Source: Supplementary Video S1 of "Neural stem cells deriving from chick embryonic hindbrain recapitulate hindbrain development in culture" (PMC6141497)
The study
The authors dissect hindbrains from chick embryos at stage 18 HH (about 3.5 days of incubation), dissociate them into single cells, grow them in culture, and ask how neural stem cells from this region behave and how multicellular spheres (neurospheres) arise.

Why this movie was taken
It belongs to the live imaging of early cultures. Cells were seeded at very low density (100 cells/ml, used to test clonal capacity), probably in embryonic stem cell medium, the paper's default. Imaging began one day later and ran for up to 18 h at 38 °C and 5% CO2, with a 10x objective. The methods give one image every 5 min, but no clock is printed in the frames shown and the exact span of this clip is not stated. The view is a single small greyscale transmitted-light field; there is no fluorescent marker and the cells are not described as electroporated. No scale bar is visible in the frames shown.

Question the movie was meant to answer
How do individual hindbrain-derived cells in sparse culture behave over time: do they divide, join or leave other cells, move, or stay unchanged?

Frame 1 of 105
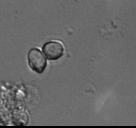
Two hindbrain-derived cells lie against each other, separated from the tissue that once held them. At stage 18 the chick hindbrain wall is a neuroepithelium of elongated progenitors, anchored to one another by cadherin-based apical junctions and cycling as their nuclei shuttle between the ventricular and basal sides. Dissociation strips that polarity and contact, and cells without a firm substrate typically round up under cortical actomyosin tension.

Both cells here have smooth, sharply bounded outlines with no visible processes, so they appear weakly attached. The rounder one shows a faint central structure, possibly its nucleus or nucleolus; its partner is ovoid and tapers to a dense tip, perhaps a retracted process or a contracted cortex. Without a lineage marker I can't call either a stem cell, and a nucleated blood cell carried over from dissection is possible. Nearby sits a coarse, granular mass, probably clumped or dying cells, with a thin-walled, bleb-like vesicle at its edge.

The pair's origin is ambiguous: they could be sisters from a division on the first day, or strangers that met. The movie tests exactly this problem, whether sparse seeding really keeps clones apart, or whether cells also join and separate.

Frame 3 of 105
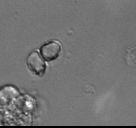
The pair holds together while both cells rework their surfaces, which suggests living cells with an active actomyosin cortex. Their shared border looks somewhat flatter and longer, as if adhesion were beginning to outweigh the cortical tension that rounds each cell. Cadherins are a plausible link in neuroepithelial cells, but three frames can't separate real spreading of the contact from a slight rotation of the pair. The smooth outlines have become angular and uneven, and the ovoid cell's dense tip has changed from a point to a blunt edge to a notched end with a small clear bulge. That is probably local blebbing or ruffling, where cortex and membrane detach and re-couple within minutes. Neither cell divides or leaves.

The neighbouring granular mass shifts and now exposes a smooth, rounded dome, so it may include intact cells as well as debris, unless the dome is a large bleb. A faint granular body travels several cell diameters away, probably drifting passively: loose material here can move without crawling.

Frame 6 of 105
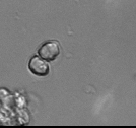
The ovoid cell pulls itself into a more compact, rounded shape while staying attached to its partner. Its tapered end first broadens and a corner rises at the opposite end. By this frame both are gone, leaving a smooth contour and a few bright granules inside. Taking back protrusions this way probably reflects the actomyosin cortex reasserting tension after local release, though the cell rolling or shifting in focus could contribute. Rounding also precedes mitosis, but I see no chromosome plate or furrow, so nothing yet points to division.

The shared border stays about the same length, which weakens my earlier suggestion that adhesion was steadily spreading. The partner keeps a thin, clear outer rim, either a lamella-like membrane fold or an optical fringe.

The granular mass moves away from the pair and turns, revealing several rounded lobes, which strengthens the idea that it is a cell cluster. Its clear vesicle travels with it, so the two are probably attached. The pair barely shifts and is evidently not tethered to the mass.

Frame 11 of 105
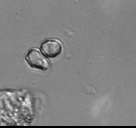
The ovoid cell's rounding was brief. It stays compact for a few frames, then turns angular again, with a corner on its free side and a dense tip at the far end, as it lengthens alongside its partner. That argues against mitotic rounding and fits repeated cycles of cortical release and contraction, although rolling could present some of these profiles. The partner instead becomes smoother and rounder, so the two cortices are probably behaving independently.

The cells remain in contact while the line joining them swings round, as the ovoid cell shifts along its neighbour's flank. Small bodies on the substrate hold their places, so the pair itself is moving. Their border again looks longer, but it has fluctuated before, and a stronger junction is only a guess. Neither cell divides or separates.

The granular mass rocks back and forth, its vesicle still beside it. Its lobes now share a smoother outer edge, perhaps a compacted cell aggregate seen from another side.

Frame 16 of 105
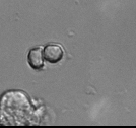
The ovoid cell remains the active member of the pair, repeatedly extending and withdrawing its surface without losing its neighbour. It smooths into an oval, briefly draws out a thin tapered tip beneath its partner, turns angular and folded, then shortens, keeping a small clear bulge at that end. This fits short-lived protrusion or blebbing followed by cortical contraction, though the tip appears while the cell is slightly blurred, so tilting could exaggerate it. The partner stays nearly round until it, too, becomes faintly angular.

The two cells swing until they sit side by side, the ovoid cell presenting a nearly straight flank to its neighbour. Contact persists through this turning, so adhesion probably withstands their movement, but neither cell shows a division furrow.

The granular mass now exposes a broad, smooth-edged dome beside ragged lobes and the trailing vesicle. That favours a compact cell aggregate carrying loose or dying material over debris alone. Because it also turns, I can't say the dome formed during this interval.

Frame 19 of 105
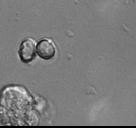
The two cells move as a unit and stay joined, so their adhesion withstands a sudden shift as well as turning. They tilt, then jump nearly half a cell diameter in one frame step, ovoid cell foremost, and largely settle, while small bodies on the substrate keep their places. Neither cell shows a broad leading lamella, so a tug from the ovoid cell's changing cortex or a passive slide of loosely attached cells is more likely than steady crawling.

The ovoid cell lengthens with a flattened flank against its partner, turns folded and angular, then smooths to an oval with a small point on its free side, another turn of the release-and-contraction cycle. The partner becomes rounder again. The border now looks shorter, blurred by dark material, which argues against progressive junction growth. Neither cell shows a furrow.

In the granular mass, a second rounded lobe appears beside the dome, supporting a multicellular aggregate, though turning may simply have exposed it.

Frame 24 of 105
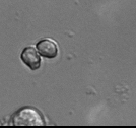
The ovoid cell goes on remodelling its cortex, and its rounder partner now changes shape more lastingly. The ovoid cell contracts into an angular block with a small clear bulge beside the contact. It then broadens with a ragged end, lengthens with a fold facing its neighbour, and shortens again to a blunt, bulging tip. Blebbing with actomyosin recoil fits this quick reversal, though rolling may supply some of the profiles. The partner stays round at first, then becomes oval with blunt corners for three frames. That is probably a shift in its own cortical tension or a pull through the contact, unless it has simply turned.

The pair swings back and forth without parting. The contact sometimes looks narrow, so adhesion seems durable but not steadily expanding. No furrow forms in either cell.

The large aggregate withdraws by more than a cell diameter and partly leaves view, its smooth dome still toward the pair. It and a faint granular clump that passes on the opposite side are probably drifting or rolling, so loose material could still bring cells together in sparse culture.

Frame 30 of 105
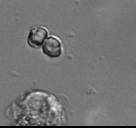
The ovoid cell now gives its clearest evidence of blebbing. Its tip lengthens into a squared, clear segment, is drawn in, then reappears as a clear bulge set off from the granular body by a dark band. After one compact frame, a wider clear rim wraps its free side. This is what membrane lifting off the cortex would look like, with cytosol filling the gap and the contracted cortex left behind, although a tilted or folded cell could mimic part of it. Such blebbing is known in weakly attached living cells and in early apoptosis; the repeated recovery favours the former so far.

The partner shows a tiny bud on its free edge, then a corner and an inner fold, so it may be starting similar activity. The pair swings through a wide arc, the ovoid cell rising past its neighbour, yet the contact holds and neither cell divides.

The aggregate recedes, then returns abruptly with its granular face exposed and thin-walled vesicle in view. So speedy a reversal fits passive rolling or drift, not crawling.

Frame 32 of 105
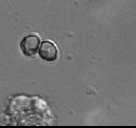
The ovoid cell completes another bleb cycle: the clear rim persists on its free side for one frame, then is gone, leaving a broader, rounder body with a small ragged bulge at its lower end. Membrane re-coupling to a rebuilt actin cortex would explain this, and such recovery again argues against terminal apoptotic blebbing, though the cell may also have rolled. The partner loses its inner fold and becomes a smooth oval, which weakens my suggestion that it was starting to bleb.

The pair holds its place, then shifts by about a third of a cell diameter in one frame step and swings slightly more side by side, past substrate bodies that stay put. The facing flanks now run parallel along a longer border, but earlier lengthenings reversed. Neither cell divides or leaves.

The aggregate sinks away and turns, its dome giving way to two lobes with a notch between them, which supports a multicellular clump. It slides sideways in the same step and to the same side as the pair, so medium flow may contribute to both displacements.

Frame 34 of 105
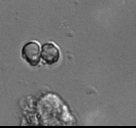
Both cells are now remodelling their surfaces, the rounder partner more strongly than before. The ovoid cell draws its ragged lower end into a dense wedge. It then becomes pear-shaped, with a smooth round body above a narrower, granular lobe, probably from local cortical contraction pushing cytoplasm into a weak spot. A slight waist sits above the lobe but is lopsided, and I see no clear cleavage furrow.

The partner goes from a smooth oval to angular, then scalloped with an uneven interior. That could be the start of its own blebbing, a tilt, or early stress; one frame can't decide. Tiny bodies appear in the cleft below the contact. They may be shed blebs, but loose granules also appear elsewhere, so drifting debris is as likely.

The ovoid cell swings level with its partner and the contact shortens again, yet holds. Meanwhile the aggregate turns and slides sideways by about a cell diameter, while the pair barely follows, which weakens my suggestion that shared flow carries both.

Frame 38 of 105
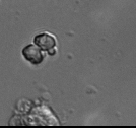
The partner now blebs too, and strongly, so cortical instability is no longer mainly the ovoid cell's trait. The ovoid cell pushes out a clear, ruffled lobe at its lower end while a small bud appears beneath the partner. One frame later, clear, angular projections crowd the cleft, their parent cell uncertain. Nearly all are then gone, leaving two compact bodies, before a round bleb about a third of a cell wide stands out on the partner's free side. Local membrane-cortex detachment followed by actomyosin retraction probably explains this; the bleb is too small to suggest a normal daughter cell. Recovery still favours living cells, but blebbing in both makes stress or early apoptosis worth watching.

This revives my suggestion that the partner was starting to bleb, and makes the bodies in the cleft more likely cell-derived than debris.

The partner swings abruptly up over the ovoid cell, yet contact holds. The aggregate sinks away and turns, drifting apart from the pair.

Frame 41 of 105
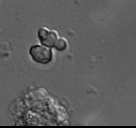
The rounder partner is now pushing cytoplasm out at both ends, the most extreme deformation so far. Its single bleb rounds up beside a shrunken, blocky body while a small ruffle rises on the opposite flank. One frame later that ruffle is an elongated lobe and the first side carries folded projections. The cell then looks three-part: a darker lobe, a central body and a smooth ball, each probably still joined. The body shrinks as the lobes grow, which fits contracting cortex squeezing cytoplasm through weak spots.

Paired blebs at opposite poles can accompany late mitosis in other cells, so division is now worth considering, and the larger ball weakens my size argument against a daughter. But I see no furrow or chromosomes, and apoptotic fragmentation fits as well; this time the partner shows no recovery.

The ovoid cell moves the other way, flattening and notching, then rounding up with a central, possibly nuclear, structure. Contact holds. The aggregate nearly leaves and returns turned, its many-lobed surface supporting a multicellular clump.

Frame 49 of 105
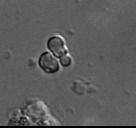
The rounder partner partly recovers: it draws one of its two large lobes back while the other stays pinched off as a ball. The upper lobe rounds up behind a tight waist, then the waist widens and lobe and body merge into a capsule, then a pear shape. Cytoplasm was therefore probably continuous through that neck, and the constriction was either a reversible cortical contraction or a furrow that failed. This corrects my earlier note that the partner showed no recovery, and weakens apoptotic fragmentation.

The ball is briefly two-lobed, then smooth and round, and remains so beside the partner. If images are 5 min apart, it outlasts an ordinary bleb, which in other cells retracts over about 1 to 2 min (PMC4632591). It may be a small daughter, a tethered cytoplasmic fragment or a stalled bleb; I see no nucleus.

The ovoid cell blebs in small scallops, then smooths, leaving a clear vesicle at its edge. Its border with the partner lengthens again. A faint granular body drifts past beneath the group without joining. Its edges are far softer than the cells', so it may lie at another height and never touch them; the pass says little about adhesion.

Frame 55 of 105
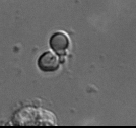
The partner takes back most of the material in its small ball and lower body and gathers it into one large round lobe. The ball shrinks frame by frame to a small knob, while the upper lobe enlarges and the body between them shortens to a narrow, granular collar. The matched shrinking and swelling suggest that cytoplasm flows through a still-open neck, driven by cortical contraction at the collar. This weakens my suggestion that the ball was a small daughter and favours a slowly retracting bleb or lobe, although shedding of part of it or a tilt could contribute. The lobe's smooth interior could also mean water uptake in a stressed cell, so recovery isn't certain.

The ovoid cell loses its clear vesicle, raises a bulge near the ball, then withdraws it and rounds up, with a dark granule appearing near the contact. The border shortens but holds. The granular body that came close drifts away, confirming that it never joined.

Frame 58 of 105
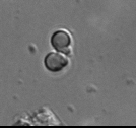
The partner nearly finishes gathering itself into one large round lobe, and the ovoid cell now builds a similar polarity. The partner's small knob fades and is gone within two frames, while its granular collar becomes a short stump at the lobe's base. The knob was probably drawn in, though the ovoid cell swings beneath it and could hide it. The lobe keeps its size, which weakens my worry about continuing water uptake.

The ovoid cell's dark granule deepens into an indentation, then into folds converging on one side, and finally into a dense, blunt tip behind a smooth round body. Local actomyosin contraction could gather membrane and granules there. In other weakly attached, highly contractile cells, such contraction can sustain one large bleb opposite a dense rear; rolling of a folded cell is the alternative.

The cells keep contact as they swing into line, and neither divides. The aggregate turns and slips partly away, consistent with passive drift.

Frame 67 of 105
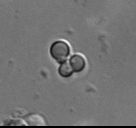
The ovoid cell splits into two rounded bodies, the strongest candidate for division so far. Its dense, folded tip persists for one frame, then a small, smooth lobe stands there behind a waist. Two frames later the lobes are nearly equal, and the new one ends slightly the larger. If images are 5 min apart, the furrow-like waist and equal halves take about 15 min. The two lobes together cover roughly a fifth more area than the undivided cell, as expected if one cell's volume is shared between two rounder bodies, so swelling is not needed to explain the new lobe.

Cytoplasm probably flowed through a still-open neck as it grew. During cytokinesis in other cells, unequal pressure between the two halves can destabilise the furrow (PMC8065111), which could explain the start as a small lobe. Contractile blebbing without mitosis could look alike: no chromosomes are visible, and the partner's similar waist reopened earlier. Lasting separation or refusion should distinguish these.

The partner's lobe widens slightly as its stump flattens into a cap and then a small dark tip, consistent with a contractile rear taking in the last of its cytoplasm. That stump first rests in the cleft between the new lobes, then on the original one as the group pivots. No outside cell joins.

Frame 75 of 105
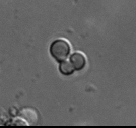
The group settles into a three-lobed arrangement, and the ovoid cell's split neither completes nor reverses. Its two lobes keep their cleft and roughly their sizes, so the rapid transfer of cytoplasm has stopped. Either pressure has balanced across an open neck, or the neck has closed. Lasting separation would favour cytokinesis, but a stable contractile waist looks the same, and no chromosomes or daughter nuclei are visible. The rim of the larger lobe curls inward beside the neck, perhaps a membrane fold or simply overlap. Late on, the smaller lobe gains a small notch and dark spots along its free edge, probably local cortical puckering.

The partner keeps its large round lobe, while its dark tip becomes a tapered base pressed more broadly against the smaller lobe. Swinging and large blebs have largely subsided, which could mean steadier cortical tension and adhesion, or declining activity in stressed cells. The aggregate still slides out and back while the group barely shifts, which further weakens shared flow as an explanation for earlier jumps.

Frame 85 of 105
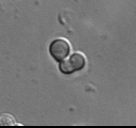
The group stays in its three-lobed form, so the earlier burst of blebbing and swinging has given way to a slow phase. The main change is in the ovoid cell, whose two lobes start to blend along their outer side. The notch and dark spots on the smaller lobe smooth away, and by this frame the cleft there is a shallow dip in an almost continuous outline. Relaxing cortical tension around a still-open neck would probably do this, which weakens the case for completed cytokinesis. Two daughters flattening against each other, or a slight tilt, could look similar. The larger lobe's curled rim softens to a small dark spot, consistent with an easing membrane fold.

The partner keeps its large round lobe and tapered base pressed against the smaller lobe, so the contact holds. Small bodies, including a crescent-shaped one, pass nearby, and the aggregate slips in and out of view. None joins, which again suggests passive drift without attachment.

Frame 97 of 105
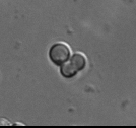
The ovoid cell's two lobes stop blending and draw apart again at their outer cleft, so the relaxation I described last time was temporary. The outline there is still nearly continuous for the first few frames. Small puckers then appear on the smaller lobe beside the cleft and persist, and by this frame the cleft is a distinct notch. Renewed actomyosin contraction at the waist probably gathers membrane there. It could belong to a late, unstable cleavage furrow or to a contractile waist without mitosis; with no visible chromosomes or nuclei, division remains unproven. The lobes become closer in size, perhaps through slight cytoplasmic flow, though a tilt could do the same.

The partner keeps its round lobe while its tapered base shortens into a dark, granular cap, consistent with a contractile rear. It settles closer to the larger lobe, narrowing the gap and compacting the group, but I can't tell whether a second contact has formed. No outside cell joins.

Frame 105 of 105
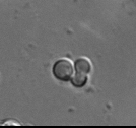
The movie ends with the group three-lobed and joined, and with the ovoid cell still in two parts. Its puckers smooth away within a few frames, but the outer notch remains as the cell straightens into a dumbbell, its waist roughly two-thirds as wide as its lobes. Lasting two-part form keeps cytokinesis the leading candidate, with daughters not yet apart. The grey interior looks continuous across the waist, which equally fits a contractile band around an open neck. I still see no chromosomes or paired nuclei.

The group swings quickly, pauses for several frames, swings partly back, then forward again. It also shifts by about two-thirds of a cell diameter, mainly in two bursts, past substrate bodies that stay put. The partner's dense cap stays against the smaller lobe throughout, so this contact probably acts as the adhesive hinge. The larger lobe nears the partner's flank, but a bright gap persists, giving no evidence of a second junction.

A granular, many-lobed cluster passes the group at a distance and leaves without joining. Over this movie, the original pair never separates and visibly recruits no cell, yet passing clusters show that sparse seeding alone doesn't guarantee isolation or clonality.

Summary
Two rounded hindbrain-derived cells stay joined while cortical tension, probably from actomyosin, repeatedly reshapes them, and one then becomes two-bodied. Times assume 5 min per image, since no clock is shown. In the first 1.5 h (frames 1–19) the ovoid cell extends and retracts its surface, and the pair pivots and jumps. It blebs clearly by about 2.4 h (frame 30). Its partner follows at about 3 h (frames 38–41), pushing out lobes at both ends. From 4 to 4.75 h (frames 49–58) the partner draws most of this material back into one large round lobe with a dense stump, so cytoplasm probably flowed through an open neck. At about 4.9 h (frame 60) the ovoid cell forms a second lobe behind a waist, and by 5.1 h (frame 62) the two are nearly equal. Their cleft softens near 7 h (frame 85), deepens by 8 h (frame 97), and remains at 8.7 h (frame 105). Recovery after blebbing argues that the cells were alive, though stress remains possible. Loose aggregates drift past without visibly attaching.

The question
The cells do not stay unchanged: both remodel strongly (frames 30–67). One probably divides. The authors' caption calls this movie a single cell dividing, and the best match is the ovoid cell, which becomes two similar lobes within about 15 min (frames 59–62) that together cover roughly a fifth more area, as expected if one volume is shared. They keep a cleft to the end (frame 105). The frames alone cannot prove it: no chromosomes, paired nuclei or separation are visible, and the partner's similar waist reopened (frames 45–49). The cells do not leave each other, and no outside cell visibly joins. They move by pivoting and jumping (frames 17–18, 26–32, 99–104), ending about 1.6 cell diameters from their start relative to fixed substrate bodies; whether this is active is unclear. The pair exists at frame 1, so its clonal or aggregated origin can't be known.

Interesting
First, the lobes exchange volume through a waist, fully enough to reverse in the partner (frames 41–58), while the ovoid cell's new lobe grows as the old one shrinks (frames 60–65). In other cells, unequal pressure between the halves destabilises the cleavage furrow, and blebs form at the poles in anaphase (PMC8065111). Unstable cytokinesis in a poorly attached cell would fit, as would contraction without mitosis. I'm fairly confident of the exchange, moderately of division. H2B and membrane reporters with labelled myosin would separate the two.

Second, each cell at some stage forms a smooth round lobe opposite a dense end; the partner keeps this, with its cap eventually at the contact (frames 58–105). Dissociated zebrafish progenitors take a similar pear shape when myosin II activity is raised, and lose it when ROCK or myosin II is inhibited (PMC4328143), but stress is an alternative. My confidence is moderate to low. Live actin imaging, ROCK or myosin II inhibition, and annexin V with a caspase reporter would test it.

Third, the contact survives jumps and pivots, acting like a hinge. In other neural progenitors, a few seconds within 4–6 µm was enough for irreversible adhesion, and clumps then resisted shaking (PMC3367915). Passing clusters here mostly stay distant, and the closest body looks out of focus (frames 43–46), so their failure to join need not mean selectivity. I'm confident of persistence only. Two-colour mixed cultures, N-cadherin blocking and controlled flow would test selectivity, and clonality too.

